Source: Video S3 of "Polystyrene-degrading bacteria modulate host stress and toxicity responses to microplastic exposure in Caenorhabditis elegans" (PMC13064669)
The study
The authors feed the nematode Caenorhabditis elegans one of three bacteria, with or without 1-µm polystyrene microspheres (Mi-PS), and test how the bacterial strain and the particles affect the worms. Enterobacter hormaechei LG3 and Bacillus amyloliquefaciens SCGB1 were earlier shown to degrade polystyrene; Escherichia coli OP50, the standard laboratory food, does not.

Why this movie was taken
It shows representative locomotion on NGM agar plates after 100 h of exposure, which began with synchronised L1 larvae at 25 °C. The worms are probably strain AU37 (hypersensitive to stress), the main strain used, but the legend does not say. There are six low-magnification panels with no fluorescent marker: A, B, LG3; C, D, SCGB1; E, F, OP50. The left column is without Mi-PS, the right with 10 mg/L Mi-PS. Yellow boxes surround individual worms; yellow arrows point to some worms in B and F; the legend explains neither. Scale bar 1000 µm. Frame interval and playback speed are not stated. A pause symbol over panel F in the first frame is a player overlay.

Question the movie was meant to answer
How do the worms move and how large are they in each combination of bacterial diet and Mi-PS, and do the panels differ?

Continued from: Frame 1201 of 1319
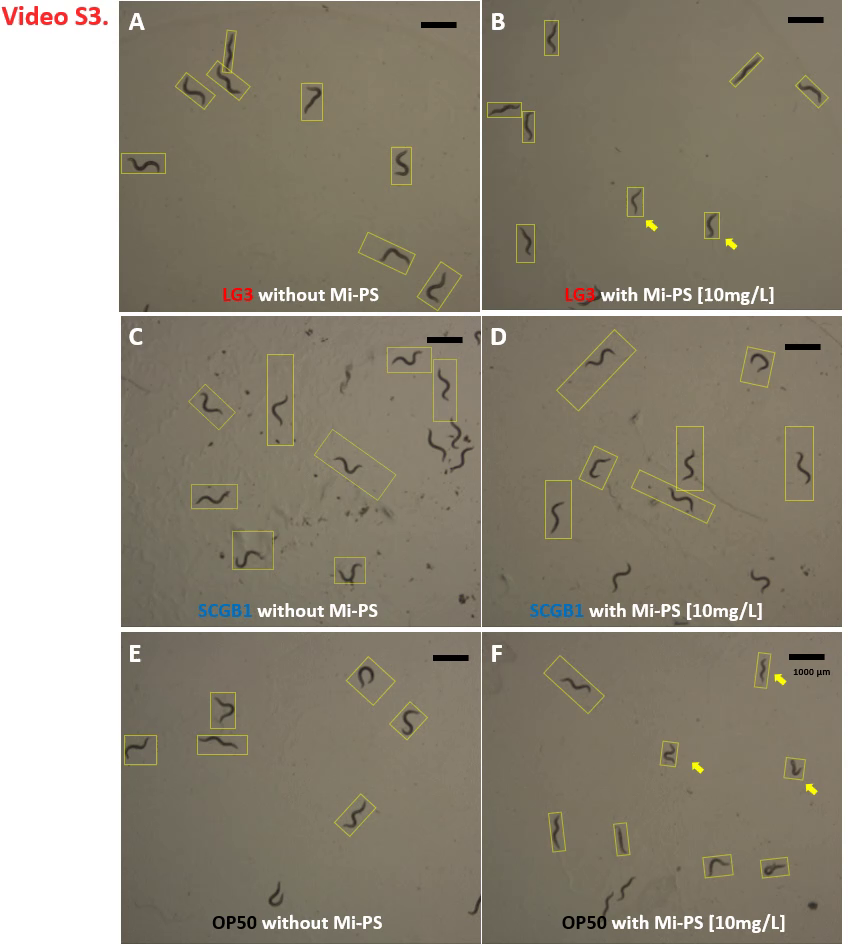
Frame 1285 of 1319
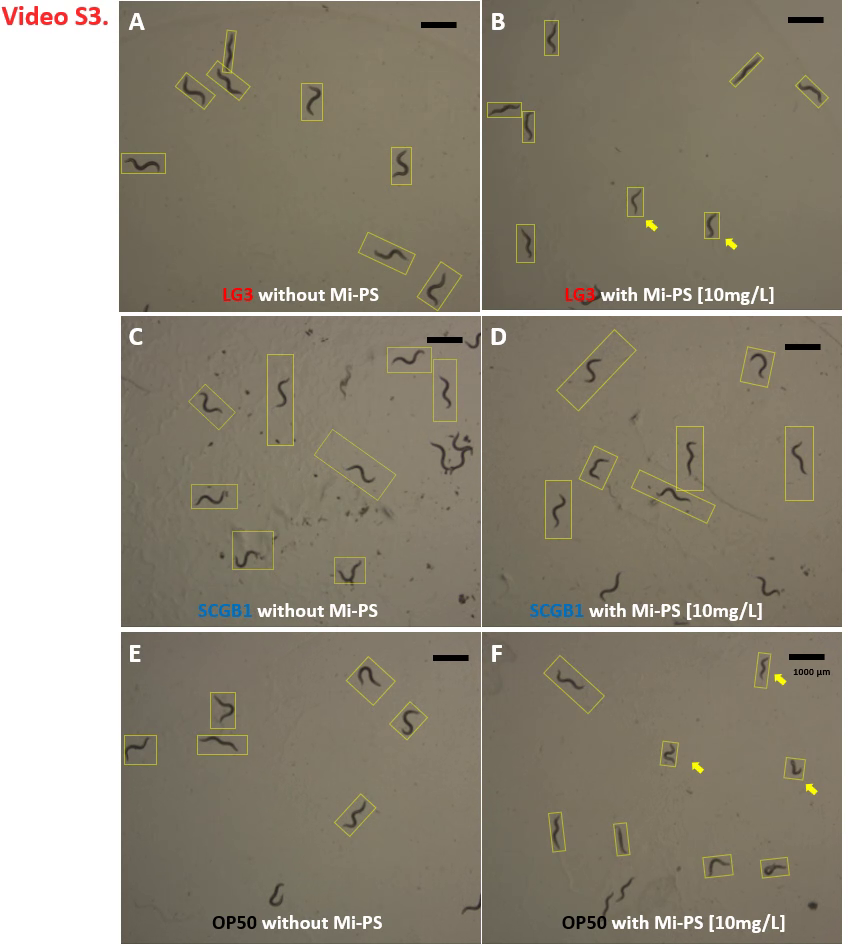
The SCGB1-fed worms continue the replayed run. The travellers renew their bends gradually and without reversing, the fastest gaining about 0.4-0.5 mm with or without particles, but without particles one compact-box worm reaches the end of a short advance and turns back. Without particles, the worm at the field edge brings more of its body into view, confirming that it crawls in, while the worms in the cluster keep bending against one another.

Size alone does not explain the low travel on LG3 with Mi-PS. A shorter worm should gain less ground per wave, but the arrowed worms keep almost the same bend, so they are barely generating waves. Most of their longer neighbours are just as still, which points to low locomotor drive, from quiescence or impairment, rather than short stride; one neighbour does pass bends along and creeps slightly.

Without particles, one hooked LG3 worm opens into an S and the arched one forms a wave, shifting about 0.1 mm. On OP50, the arch loosens and the unboxed hook curls in place; with Mi-PS, one worm covers about 0.25 mm, mostly before it slows.

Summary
C. elegans crawls by passing alternating dorsal and ventral muscle bends along its body; the agar resists sideways slip, so the wave pushes the animal forward. On SCGB1, with or without Mi-PS, many worms sustain runs of two to three waves, the main travellers covering about 0.9-1.7 mm over the clip and gaining roughly three quarters of a wavelength per wave; a few hold one bend, and one without particles turns back. On LG3 and OP50 most worms stay near one place: several pass bends along, but slowly, and one OP50 worm with Mi-PS runs at a pace within the SCGB1 range, then slows. The movie opens with a hold and a skip (frames 10-13). At about frames 208, 505, 805 and 1102 the SCGB1 clips restart, and the OP50 and LG3 clips slightly later, so everything afterwards is the same animals and largely the same run replayed. Real time is unknown; the run probably lasts only seconds. Diet or particles could act through nutrition, gut stress, neuromuscular function or the drive to search for food; the movie cannot separate these.

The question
Partly. Size depends on both: without Mi-PS worms on all diets are about 1.2 mm long; with Mi-PS, LG3 and OP50 worms are about 0.9-0.95 mm and a third smaller in area, including unarrowed ones, whereas SCGB1 worms stay about 1.2 mm (frame 1). Movement differs mainly with diet: SCGB1 worms travel most, with no clear particle effect (frames 208-499, repeated at 505-796). LG3 worms with Mi-PS are almost motionless except one that creeps about 0.2 mm, whereas five without pass bends along slowly, one moving about 0.4 mm (223-526). OP50 worms mostly stay put in both treatments. Few animals, one replayed run, possibly selected worms, and unknown, perhaps unequal, recording speeds prevent a rate or statistical comparison.

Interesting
1. Mi-PS goes with smaller worms on LG3 and OP50 but not on SCGB1, although LG3 also degrades polystyrene, so degradation alone may not protect growth. Diluted food, gut retention or poorer feeding could explain it. The size difference is clear, its cause is not. Measuring length over time, bead load and pumping, with inert beads on each diet, would help.

2. On LG3 with Mi-PS, long and short worms are nearly all still, so low movement is not simply small size. It could be satiety, quiescence or impairment. Touch tests, pumping rates and transfer to OP50 would help.

3. Two OP50 worms without particles bend deeply and reopen almost in place (frames 424-499, 1045-1093). Their bends slide along the body, but by less than half a wave per clip, so the wave is slow rather than broken, from dwelling or weak drive. One OP50 worm with Mi-PS switches from running to near rest (301-424), which favours behavioural state in that animal. Confidence is moderate. Curvature tracking over minutes, with calcium imaging of command interneurons, could distinguish these.

4. On SCGB1 without Mi-PS, one worm curves into a group, a neighbour approaches and another crawls in (208-499). This could reflect attraction, a patch of food or chance; it is one event, so confidence is low. Tracking many worms on uniform and patchy lawns, against simulated random paths, would test it.

